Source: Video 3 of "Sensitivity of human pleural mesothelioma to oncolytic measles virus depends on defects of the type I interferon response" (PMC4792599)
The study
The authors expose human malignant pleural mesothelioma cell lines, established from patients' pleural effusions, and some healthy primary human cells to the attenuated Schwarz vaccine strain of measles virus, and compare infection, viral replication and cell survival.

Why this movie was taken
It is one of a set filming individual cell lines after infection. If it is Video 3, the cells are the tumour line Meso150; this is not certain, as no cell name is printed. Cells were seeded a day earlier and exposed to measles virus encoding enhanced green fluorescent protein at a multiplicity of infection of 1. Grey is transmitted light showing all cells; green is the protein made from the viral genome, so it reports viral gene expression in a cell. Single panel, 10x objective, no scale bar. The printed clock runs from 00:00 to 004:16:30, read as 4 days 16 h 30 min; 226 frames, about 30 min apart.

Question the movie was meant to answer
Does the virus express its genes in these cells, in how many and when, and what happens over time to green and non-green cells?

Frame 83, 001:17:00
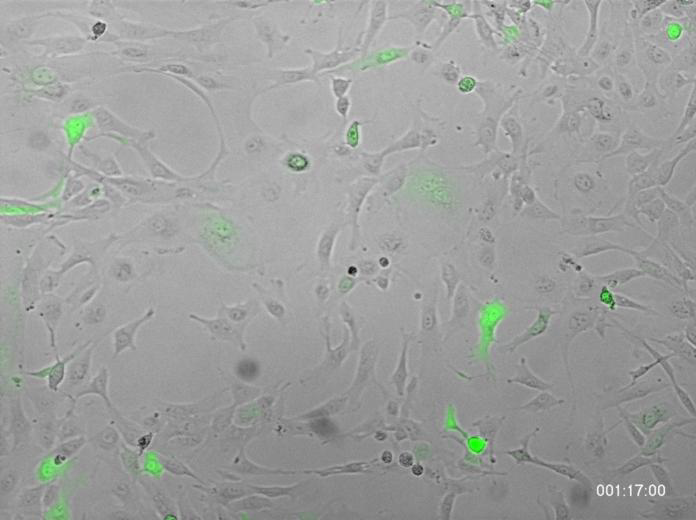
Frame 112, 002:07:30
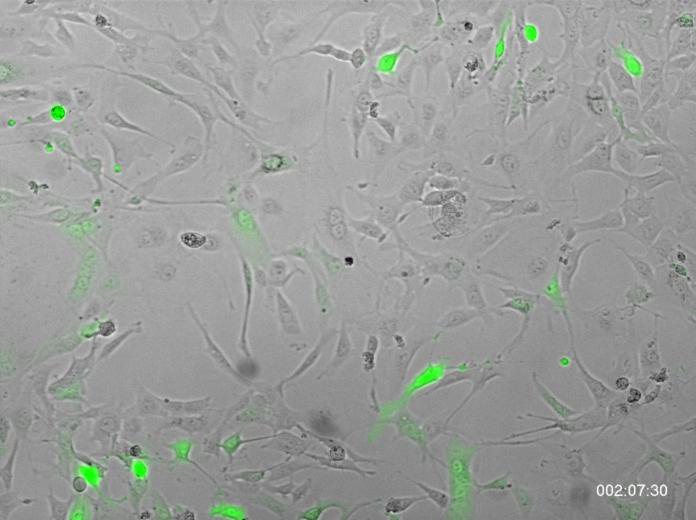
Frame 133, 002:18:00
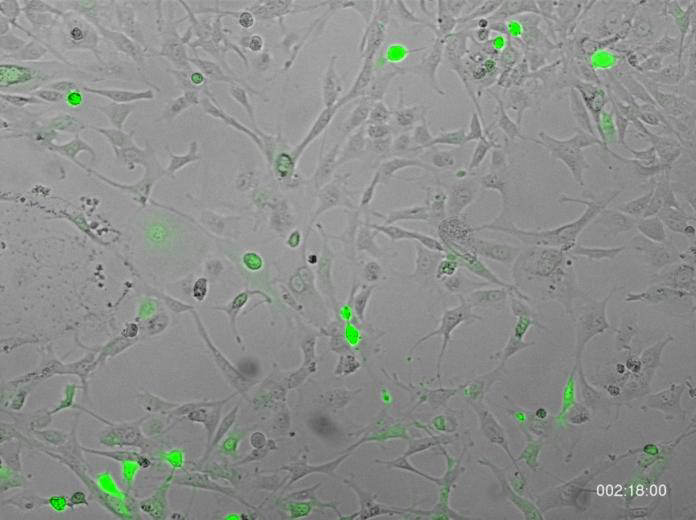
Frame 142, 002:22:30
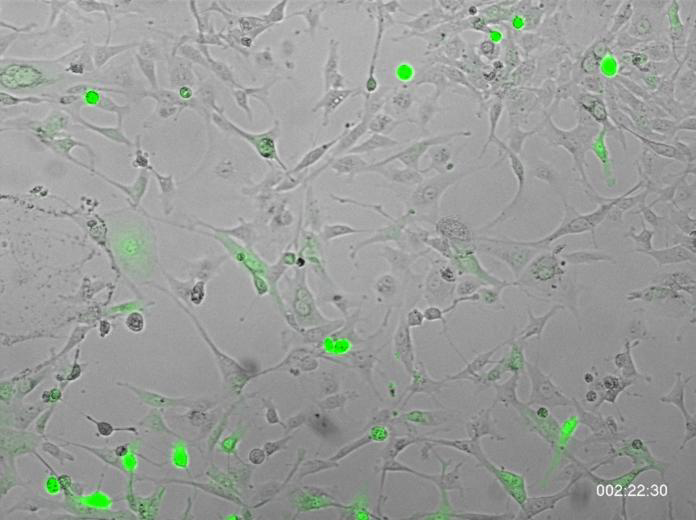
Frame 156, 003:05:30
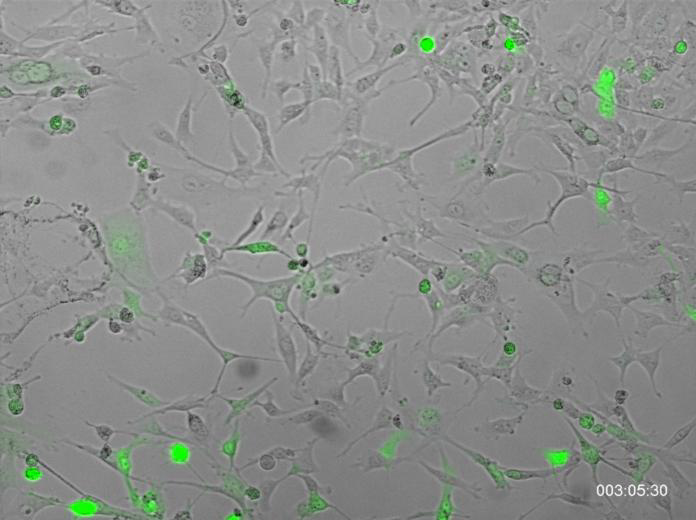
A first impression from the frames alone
The largest syncytium grows from a dim cell, while the brightest cells mostly fail to fuse. Frames and notes: at 002:02:00 several flat neighbours of a dim positive cell become GFP-positive together. More join by 04:30, and the sheet ends with about eight nuclei. The brightest cells touch neighbours for hours and mostly keep separate bodies; the one at lower right that fused had been bright for about a day and gained a single partner. Known: fusion needs H and F on the surface and a receptor and close contact on the partner, so GFP level alone need not predict it. Inference: fusion here may depend on the recipients (flat, close-packed, perhaps high in CD46) or on an early window, and brightness may reflect compaction and long survival without fusion. Dilution into a large sheet would also make a syncytium dim, but the founder was already dim beside its negative neighbours.

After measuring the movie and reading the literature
Dim founder was part of a larger cell
A sheet of tumour cells turns green together as measles virus appears to fuse them, but the dim spot called its founder is a remnant of a larger green body at the edge of the picture, and one of the four brightest objects fused 30 minutes later.

Untested first: fusion per hour of contact, the founder's true total fluorescence, and surface H, F and CD46. None can be measured from this file.

Measles-infected cells can fuse with neighbours and share cytoplasm, and so the green reporter. The first reader proposed that a dim cell founded the largest fused sheet here while the brightest cells mostly did not fuse.

The sheet is real. Between frames 100 and 101 several flat, touching cells turn green together; borders had just faded, nuclei later gather, and the body loses its green in one frame at 130. It is one of two large sudden events found in 226 frames.

The founder's dimness does not stand. The visible spot holds about 3,000 display units, yet the box around the new sheet gains about 25,000 in half an hour while controls stay flat, at every cut-off tried. Tracked back, the spot is continuous to frame 83 and at frame 82 is part of a 17,500-unit green body on the left frame edge, which had been brighter still. The overlay clips weak green to zero, while the paper's plot of field fluorescence has a nonzero baseline. I infer that most of the founder's green lay below the floor or outside the frame. Against this, changes of shape alone moved the signal of tracked cells at most 1.3-fold per frame, and averaging recovered no hidden green. The hidden store is therefore a deduction.

The second half is weak. One of the four brightest objects fused at frame 102; its mean fell from 55 to 30 while its total stayed near 90,000, which shows how a bright cell becomes a dim sheet. Three of four had no detected fusion, but neither did 39 of 40 others (p = 0.18; 0.13-0.41 at other cut-offs). Two events cannot rank bright against dim.

One of four other movies shows similar events, including a dim sheet beside compact bright cells and a display-negative giant that turns green in one step. The probable Video 5, said to lack syncytia, shows none.

The paper reports syncytia for other lines, not for Meso150, and its video plot gives only field means. The nearest paper opened shows measles fusion proteins reaching new cells ahead of the replication complex, so imperfect coupling of reporter and fusion would be no surprise.

Verdict: ordinary syncytium formation; the apparent dimness is best explained by display clipping and the frame edge. A role for flat recipients is not excluded, only untested.

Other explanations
1. First reader's reading: fusion set by flat, close-packed recipients or an early window, independent of GFP (about 12%). For: recipients are flat and touching; 3 of 4 bright objects had no detected fusion. Against: founder total unknown; 1 of 4 bright objects fused after about a day of brightness, which argues against a strict early window.
2. Another green cell was the donor, for example the star-shaped cell at (82,197), component 5.9k (about 15%, compatible with the display explanation). Against: it stays separately green at frames 101-102 and is also too small.
3. Simultaneous new viral expression in infected neighbours (about 3%). Against: one-frame change, borders fading at frames 99-100, nuclei clustering, collapse as one unit.
4. Exposure step or splice (under 2%). Against: flat controls.
5. Bright cells fuse more readily: cannot tell from two events.

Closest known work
Nearest: PMC13729160 (opened, passages). Same: measles cell-to-cell spread by fusion and cytoplasmic sharing; tagged H fills new cells before the RNP-linked signal, so replication reporters need not track fusion machinery; rapid syncytia in immortalized lines stated. Differs: airway epithelium and H358 cells, nectin-4, no founder-brightness test. Left as new: nothing established; only the untested question of founder GFP versus fusion outcome.
PMC8472861 (opened, passages): review; henipavirus fusion varies with membrane cholesterol, cytoskeleton, glycoproteins and cell line.
PMC4792599 (source, opened): syncytia by cell line only.
PMC6723339 (search abstract only): tetherin reduces measles fusion through glycoprotein production.
Search covered titles and abstracts of open papers.

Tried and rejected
Brightness step or splice: rejected. Visible spot as sole source of the sheet's green: fails at face value, at all five cut-offs. Thickness change alone as the cause of the jump: not enough, 1.06-1.30-fold at most in four tracked objects. Recovering sub-floor green by averaging: failed. Bright/other cut-off choice: six cut-offs, none significant. Detector check: 9 hits in s005, 0 in s006, as the paper's syncytia list predicts if file order holds; it misses partners within 8 px of existing green, so two events is a lower bound. A lower-left bright pair that touched near frames 86-90 and later looked separate was not scored as fusion.

